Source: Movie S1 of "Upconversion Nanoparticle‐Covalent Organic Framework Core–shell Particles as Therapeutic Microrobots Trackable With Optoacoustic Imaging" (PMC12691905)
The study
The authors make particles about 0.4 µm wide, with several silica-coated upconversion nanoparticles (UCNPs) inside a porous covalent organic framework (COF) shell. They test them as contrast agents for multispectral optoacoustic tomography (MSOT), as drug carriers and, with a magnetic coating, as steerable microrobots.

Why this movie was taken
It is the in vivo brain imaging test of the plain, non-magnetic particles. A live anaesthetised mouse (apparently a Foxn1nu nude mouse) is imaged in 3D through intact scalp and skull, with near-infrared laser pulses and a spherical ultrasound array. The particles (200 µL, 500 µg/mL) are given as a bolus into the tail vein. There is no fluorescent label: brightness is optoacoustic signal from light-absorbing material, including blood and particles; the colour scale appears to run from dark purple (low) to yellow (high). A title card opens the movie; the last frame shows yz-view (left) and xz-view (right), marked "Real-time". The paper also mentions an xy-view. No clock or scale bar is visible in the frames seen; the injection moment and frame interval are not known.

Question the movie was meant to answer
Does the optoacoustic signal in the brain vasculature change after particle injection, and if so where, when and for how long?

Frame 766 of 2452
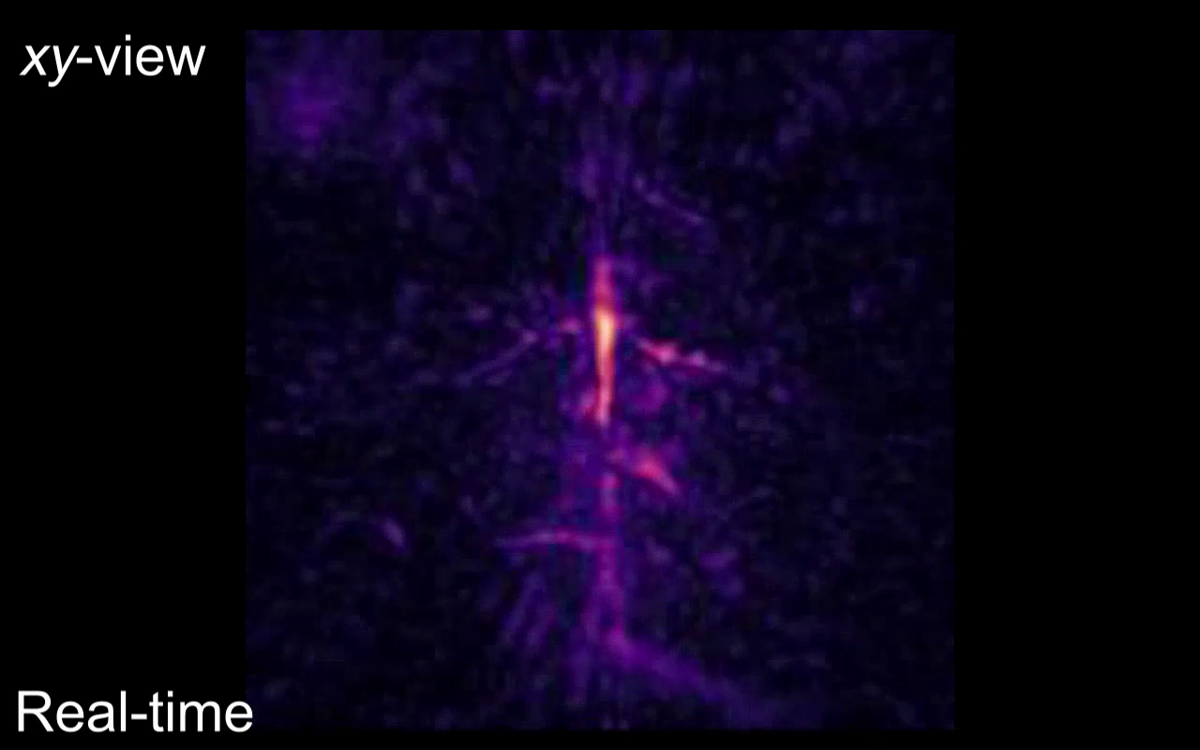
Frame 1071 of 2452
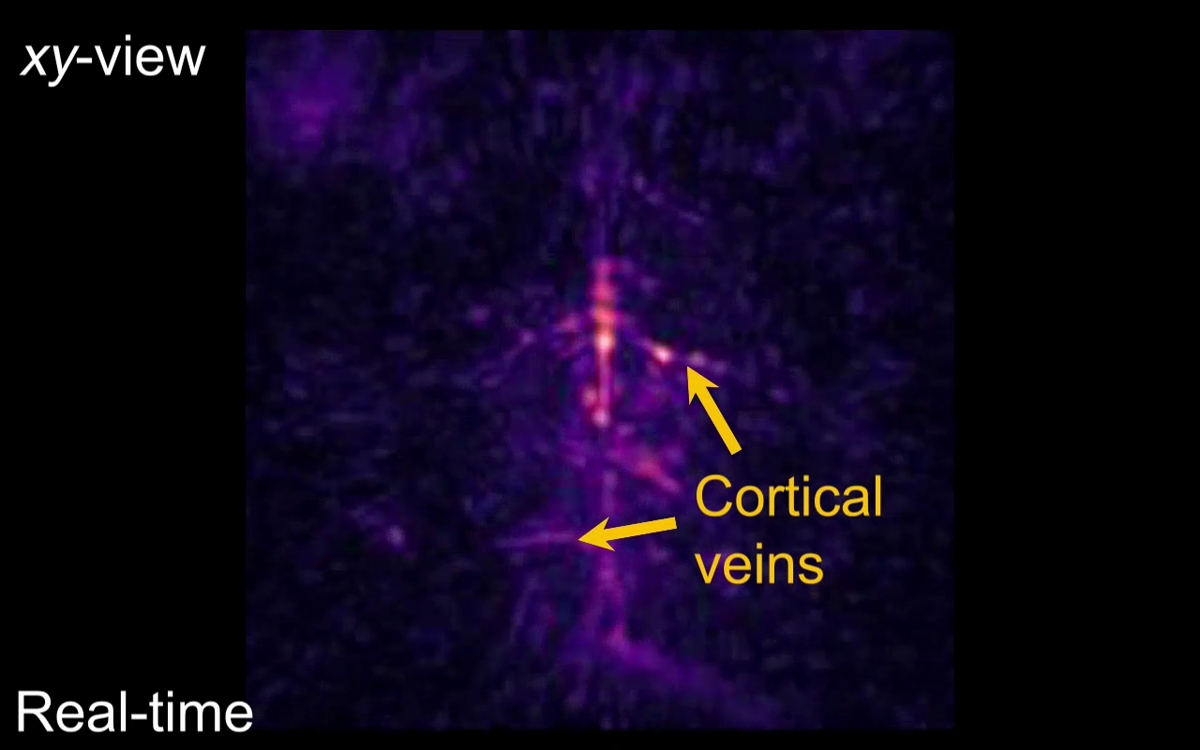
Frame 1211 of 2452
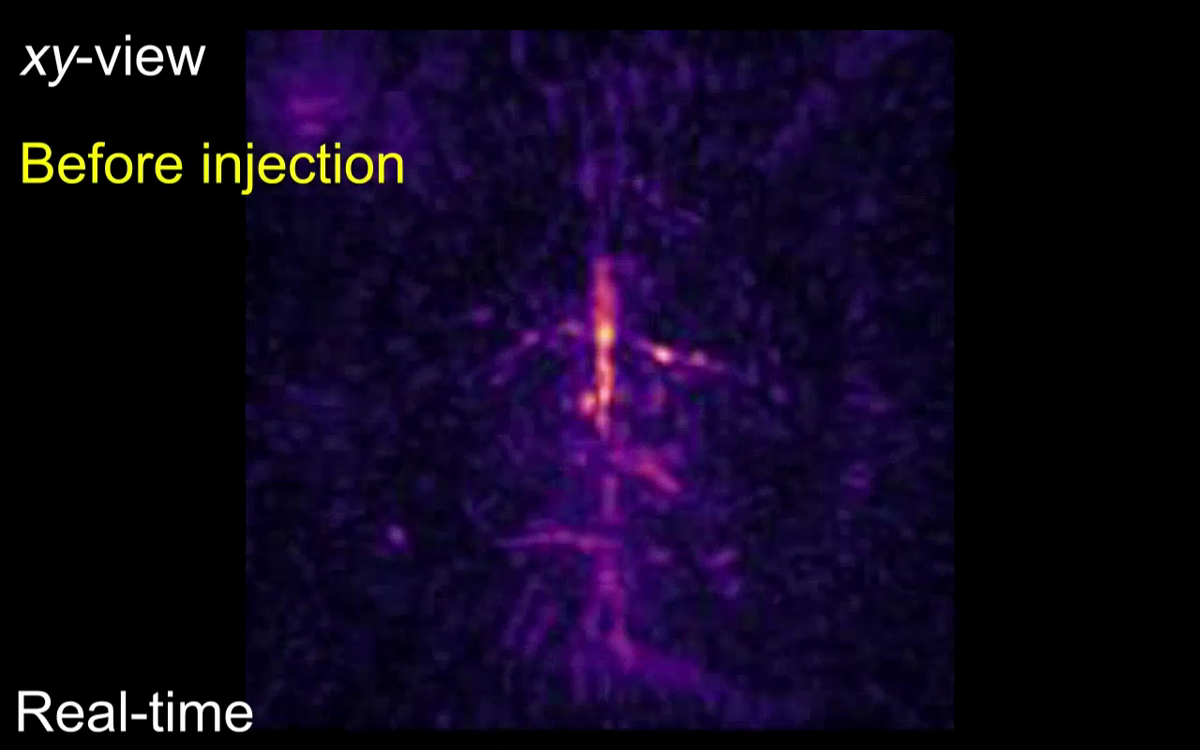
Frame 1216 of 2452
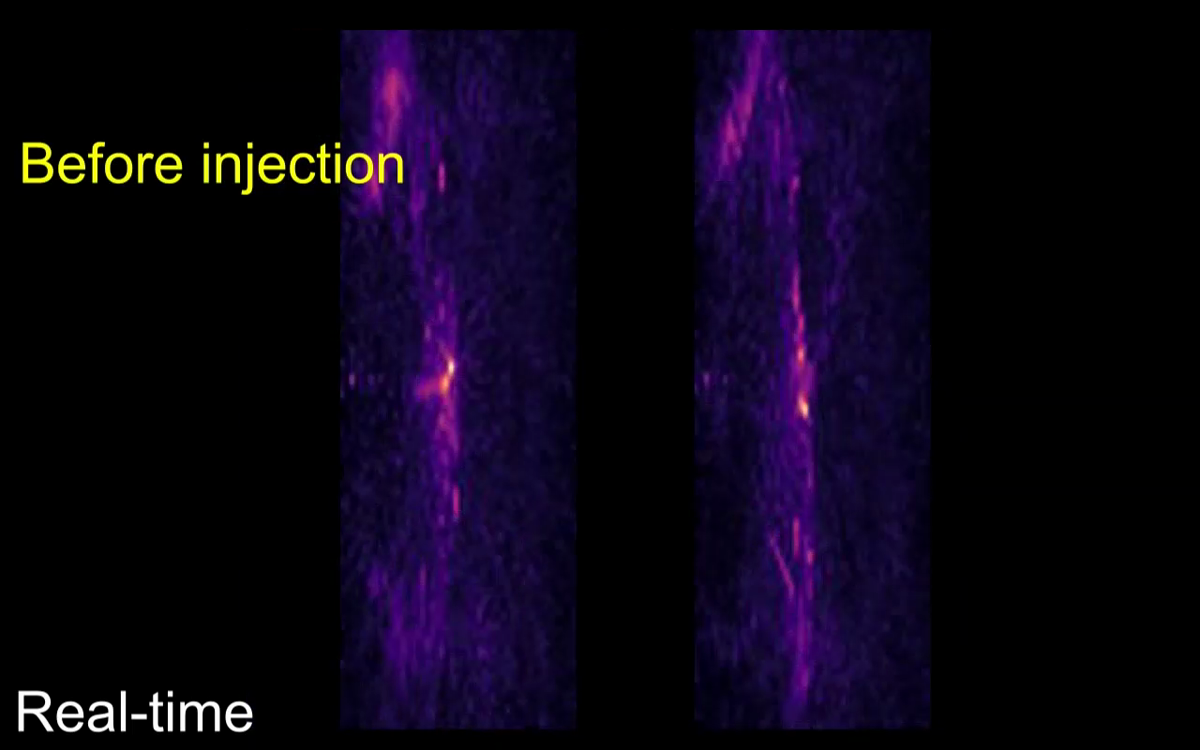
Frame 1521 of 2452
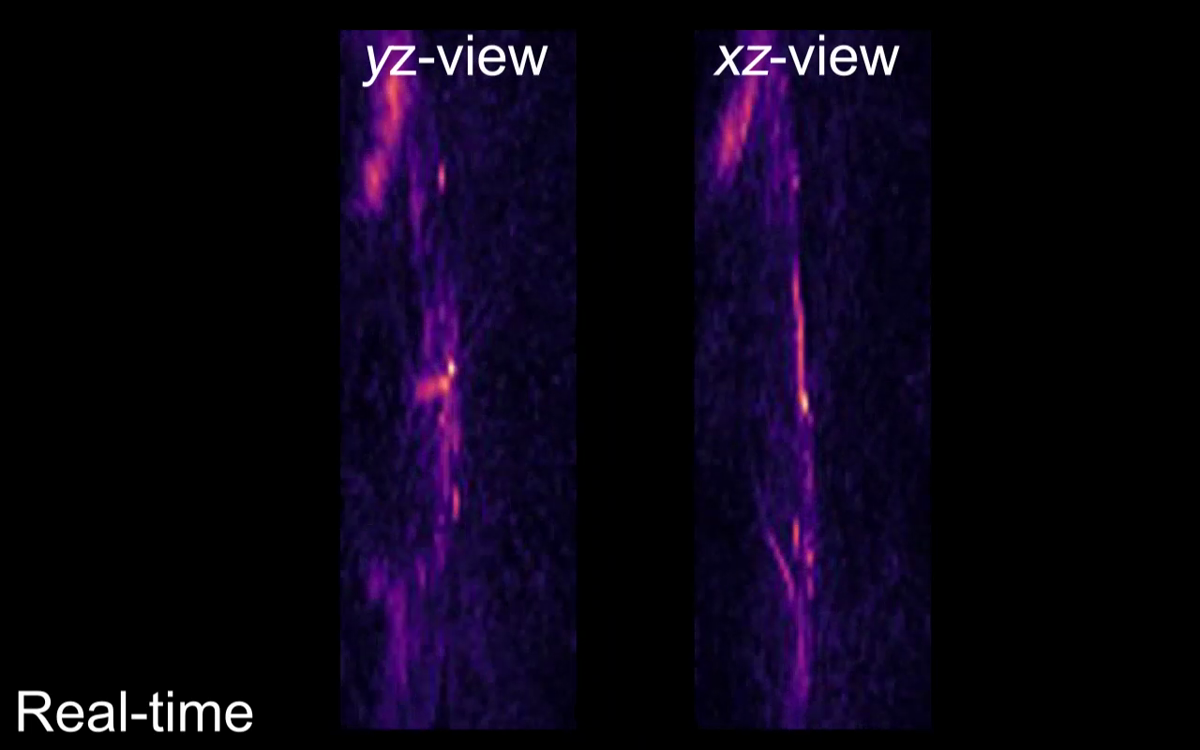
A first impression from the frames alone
Bright spots in one cortical vein strengthen progressively relative to the vein and the sinus after the first pass. In the frames, this vein is a fairly continuous line during its first brightening (461, 486) and a weak line at 624. It then resolves into one or two compact spots that grow from 693 to 1071, until one rivals the sinus. The matching yz spot gets stronger late (about 2116-2411). My notes favoured a fixed bend or junction, because the same stretch was already the brightest part of the vein at baseline. That explains where the spot is, but not why it rises against the same vein's neighbouring segments and the sinus as the bolus declines. A purely geometric bright spot should keep a constant ratio to its own vessel. Possible causes are particles held at a junction or slow-flow pocket, uptake by leukocytes or perivascular cells, local widening, or a nonlinear image-processing effect. The first two are speculation.

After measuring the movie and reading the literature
Two spots in one brain vein outlast bolus
In one mouse, after light-absorbing particles are injected, two small spots in one brain-surface vein stay bright while the rest of that vein and the main sinus fade; much of their apparent growth comes from the movie's automatic brightness scaling, and the cause of the remaining contrast cannot be settled from the movie.

The tests that would settle the cause (spectrum at the spot, unscaled volumes, saline injection, histology) are absent and cannot be run on this movie. What follows concerns 1 of 4 veins in one mouse.

When absorbing particles pass through a vein, the whole vein should brighten and fade together, so a bright bend should keep a fixed ratio to its neighbours. Against the stretch just lateral, spot 1 does so at first: 1.3-1.5 before injection and through the first pass. From about frame 600 it departs, reaching 1.9, 2.8 and finally 3.7; a second spot rises more modestly. The side replay of the same recording agrees. Three other veins keep their profiles. The observation is therefore present in the published pixels. Against the proximal stretch the evidence is weaker: the ratio climbs from 1.55 to about 2.5, but had already been 2.5-2.8 early in the bolus.

The word 'strengthen' needs correcting. Frames appear rescaled to their own maximum, and as the sinus fades everything else gains about twofold. Against the eye the spot rises 27%, against noise it is nearly flat and below its first-pass peak, while the neighbouring vein and sinus fall. The spots fail to wash out; whether they grow is unknown.

Fixed geometry alone does not fit the changing ratio. Whole-head motion is unlikely: the contralateral region stays within 0.7 px and the sinus within 0.9 px sideways, though up to 2 px along its length. Subtracting the scaled first-pass vein leaves two compact sources that emerge after the first pass; one starts off the vein axis and creeps about 12 px toward the sinus. Retained or slow-moving particles would do this. So would a small local change in the vein seen through imperfect sampling; the sinus itself breaks into beads at 391-416. I rate these equal, about 38% each.

The pattern appears in 0 of 2 other movies, which used different particles and mice. The paper describes vessel brightening and magnetic trapping, not field-free focal retention, and its still shows this vein as a continuous line. The nearest opened paper found rare capillary arrest of 5 µm droplets and no obstruction of larger vessels; two others found no blockage. What is left as new is a persistent spot in a cortical vein without a field, seen once, cause untested.

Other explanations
1. Small local change in vein position, calibre or angle, seen through limited-view or voxel sampling (about 38%, tied). For: residual 1 drifts; spot 1 peak moves 667 to 662 px and spot 2 691 to 698 px; regular beading of the sinus at 391-416 shows this pipeline can make beads; spot 1 is near a pre-existing bend; earlier swings of spot/proximal vein. Against: neighbouring regions nearly still, depth unchanged at display resolution. A wholly fixed geometric spot is not enough, because spot/gap was constant and then rose. Test needed: raw volumes; not available.

2. Display processing alone (about 12%). Gain rescaling is well supported and explains much of the visible growth, but gain cannot alter ratios within a frame. An undocumented nonlinear step could. Against: three other veins keep their profiles.

3. Late-filling tributary or crossing vessel in projection (about 8%). For: residual 1 first appears about 10 px anterior to the vein axis. Against: same depth, compact, not fading.

4. Uptake by leukocytes or perivascular cells (about 4%). The slow creep is compatible with a rolling cell or clump; nothing identifies a cell, and no scale or clock gives a speed.

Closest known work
Nearest opened: PMC10275987 (passages): absorbing 5 µm droplets in mouse brain; fewer than 1% arrested, in capillaries; no vessel larger than a capillary obstructed. Same: injected absorbers, brain optoacoustics, occasional arrest. Different, and all that is left as possibly new: a field-free persistent spot in a cortical vein within one recording; unproven as retention.
PMC11740951 (opened): CuS particles, no capillary blockage detected; spleen uptake by 10 min.
PMC12160020 (opened): 4 µm capsules, no capillary arrest; notes limited-view effects for endogenous blood signal, which supports rival 1.
PMC10514062 (search abstract only): microbubbles aggregated and driven by ultrasound in brain vessels; here no field was applied.
PMC12691905 (source, opened): magnetic trapping only.

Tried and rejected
Inferno and magma inversion (false jumps; replaced by luma). Noise box overlapping the 'Cortical veins' label (replaced). Spot 2 centroids and spot 2/lower-field registrations at 790-1120, contaminated by arrow and text. A suspected head jerk near frame 1000: drift is gradual with no clear step. Whole-head motion as sole cause: neighbouring regions nearly still. Creep converted to speed: no clock or scale. Late S3 max/median of about 6: profile end on the sinus.

